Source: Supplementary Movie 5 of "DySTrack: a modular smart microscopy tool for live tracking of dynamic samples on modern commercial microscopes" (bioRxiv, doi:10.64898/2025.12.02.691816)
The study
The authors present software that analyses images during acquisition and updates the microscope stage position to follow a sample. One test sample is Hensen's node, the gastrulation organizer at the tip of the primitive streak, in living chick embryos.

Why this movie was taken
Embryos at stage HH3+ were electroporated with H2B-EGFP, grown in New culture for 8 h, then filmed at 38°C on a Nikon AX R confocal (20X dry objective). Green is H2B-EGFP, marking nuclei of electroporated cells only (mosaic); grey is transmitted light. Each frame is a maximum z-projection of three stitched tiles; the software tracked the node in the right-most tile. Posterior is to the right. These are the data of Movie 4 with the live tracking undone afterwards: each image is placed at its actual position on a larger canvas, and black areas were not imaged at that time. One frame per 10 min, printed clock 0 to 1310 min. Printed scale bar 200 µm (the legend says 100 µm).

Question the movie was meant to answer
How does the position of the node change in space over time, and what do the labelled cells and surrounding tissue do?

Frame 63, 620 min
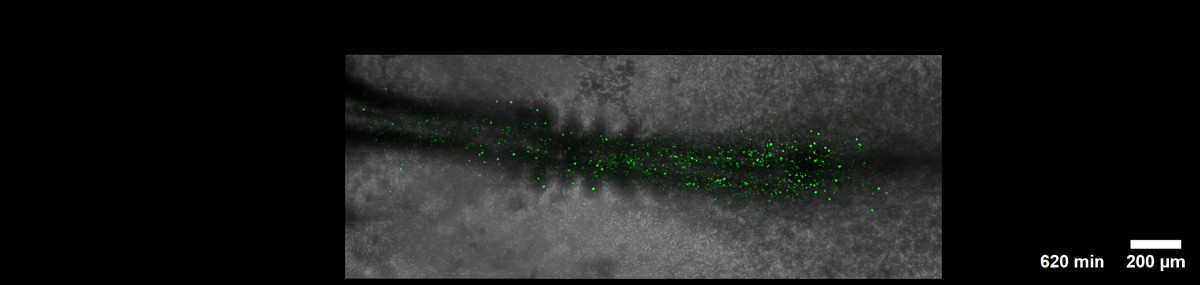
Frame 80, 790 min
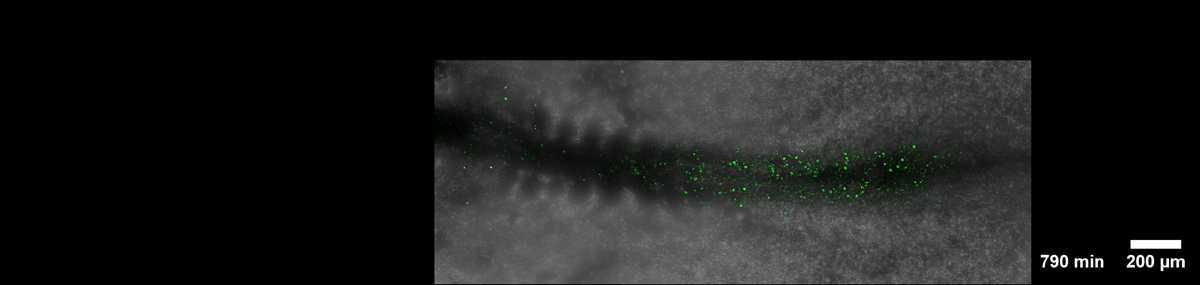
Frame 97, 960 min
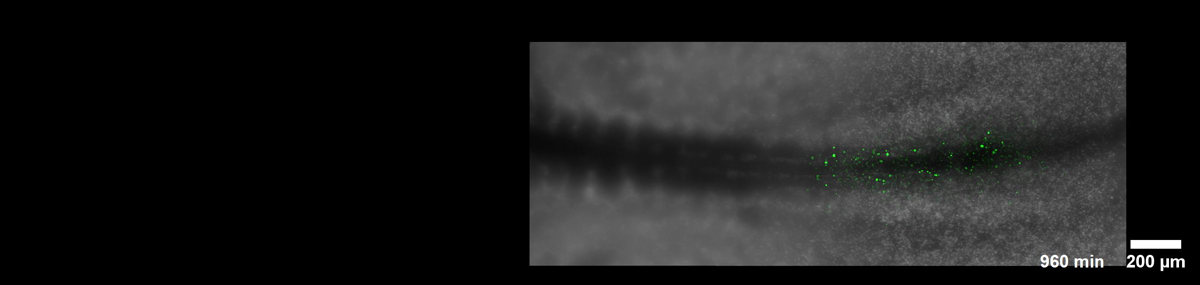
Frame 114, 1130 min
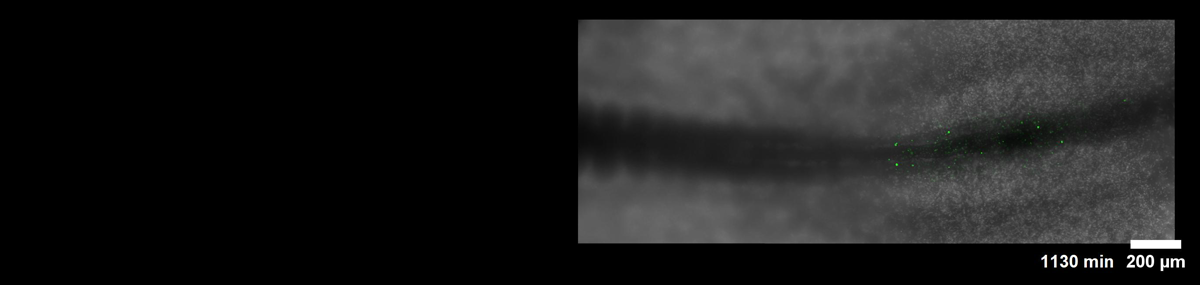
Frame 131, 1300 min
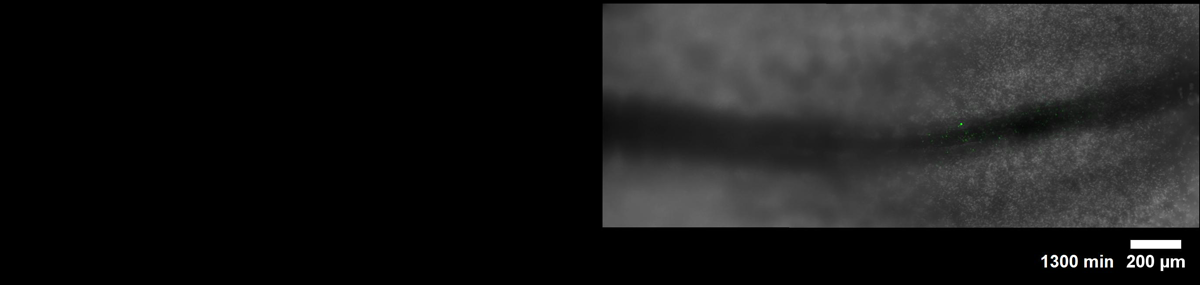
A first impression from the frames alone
Axis lengthening seems to outrun segmentation. Seen: four to six clefts per side are clear by about 620-790 min. Afterwards the posterior limit of visible clefts hardly advances, while the node travels several hundred µm further and the unsegmented stretch roughly doubles. Defocus explains this poorly: sharpness improves toward the node, and the older, more blurred clefts stay recognisable, so new clefts behind them should be easier to see. Fine longitudinal lines are resolved in this stretch from about 850 min, yet no obvious transverse clefts. Known: at the published early somite rates cited in the notes, several more pairs would be expected. Inference: segmentation may slow before or independently of regression, because the clock or wavefront stalls or the bending tissue fails to form clefts.

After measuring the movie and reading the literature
Apparent segmentation stall is mostly lost focus
In this single chick embryo the body segments seem to stop being added while the axis keeps growing, but at least one more pair of segment borders forms behind the supposed last one, and the tissue then goes so far out of focus that the film cannot tell whether segmentation slowed.

Somites form from head to tail while Hensen's node regresses. The first reader saw the cleft limit stop while the node moved on, and suggested that segmentation slows or stalls. The tests that would settle this, raw z-slices or a somite count in the fixed embryo, are not available, and there is only one chick embryo; Movie 4 shows the same one at twice the resolution.

The impression holds for deep clefts. The last deep upper cleft stays at 2600-2556 µm from 600 to 900 min, while the node moves from 3218 to 4138 µm by 1290 min.

It does not hold for all clefts. Of three candidate pairs behind it, one is firm: near 2665 µm, on both sides, in three of three axis bands, from about 720 min to the end, and visible by eye. A second near 2755 is probable, a third near 2860 tentative. Several results count against reading more into them: tracks of the later two partly begin too early, and bands off the axis also contain symmetric features.

The reader argued that sharpness improves towards the node, so new clefts should be easier to see. At 990 min, sharpness is equally poor from 2330 to about 3050 µm, a fifth of its level at 690 min, and improves only beyond 3250-3450 µm. Labelled nuclei vanish there too. Old clefts stay recognisable because they began strong: on the upper side two lost about four fifths of their prominence, though lower ones lost less. Artificial blur flattened weak features in frame 70, but the youngest cleft of frame 63 survived it. So the movie is poor at showing new clefts, not proven blind to them.

The paper supplies the cause of the blur: the stack follows the node, anterior tiles share its z, and the embryo curves out of plane in the second half. Fig. 3 shows one mid-movie frame, and no somites are counted.

The unsegmented stretch did lengthen, from about 620 µm to 920-1170 µm by 870-890 min, depending on how many candidates are accepted. That agrees with published acceleration of chick elongation over the first ten somites (PMC4384752). Against about 75-90 min per somite (PMC11025740), seven to eight more pairs were due after 620 min; I can vouch for one. Late on, regression itself fades from about 130 to 16 µm/h, for reasons untested.

My verdict: a complete stall from 620 min is contradicted; slowing after about 750-850 min cannot be told from loss of focus, which I judge likelier.

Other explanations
1) Real slowing or arrest after about 750-850 min. For: only one firm new pair, no convincing series beyond 2870 µm where about five pairs would be due by 1310 min (PMC11025740), some clefts survive artificial blur, and node regression itself nearly stops late, so the embryo may be failing. Against: the stretch is out of focus and no in-focus control exists. About 0.2.
2) Complete stall from 620-790 min, as the sharpest form of the claim. Against: the pair near 2665 µm on both sides from about 720 min in 3 of 3 axis bands. About 0.05.
3) Clock runs but bending tissue forms only shallow clefts. For: later clefts are shallower. Against: blur lowers all contrast; no clock data. About 0.05; not separable here from 1.
4) Scale or canvas error. Against: clefts stay nearly fixed on the canvas and tile width agrees with the 200 µm bar if tiles are 1024 px (assumed). Under 0.02.

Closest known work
PMC11025740 (opened at passages), the nearest: time-lapse of chick early somites, about 75 min each up to somite 5, 90 min from 6 on, lengths about 116-155 µm for the early ones, 11 embryos. Same organism and stage; differs in having clefts in view and many embryos.
PMC4384752 (opened): chick axis elongation accelerates over the first 10 somites, then slows, with little change in somite rate. Same point that the two need not keep step; here one embryo and no molecular data.
PMC11466625 (opened at passages): introduction states that the clock period is insensitive to elongation progress.
PMC2836991 (abstract only): oscillator arrest at the end of segmentation, much later.
Left as new: nothing established; only the untested possibility of slowing after about 750-850 min in this embryo.

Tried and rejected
Left-right correlation: 0.66-0.76 at zero lag for 2600-2920 µm, but also 0.58-0.70 for 2920-3240 µm from 830 min on, so not specific. Time-averaged bilateral matching: 5 pairs on the edge against 3 and 5 off axis, rejected. Persistent-track matching: 3, 5 and 2 in axis bands against 2 and 1 off axis, only weakly better; I rely on candidate 1 because it recurs in all axis bands. Edge-contour kymographs: noisy beyond 2800 µm. Somite period from onset times: too imprecise, and two candidates have tracks beginning too early. Cannot be run: raw z-slices, fixed-embryo somite count, clock reporters, a second chick embryo.

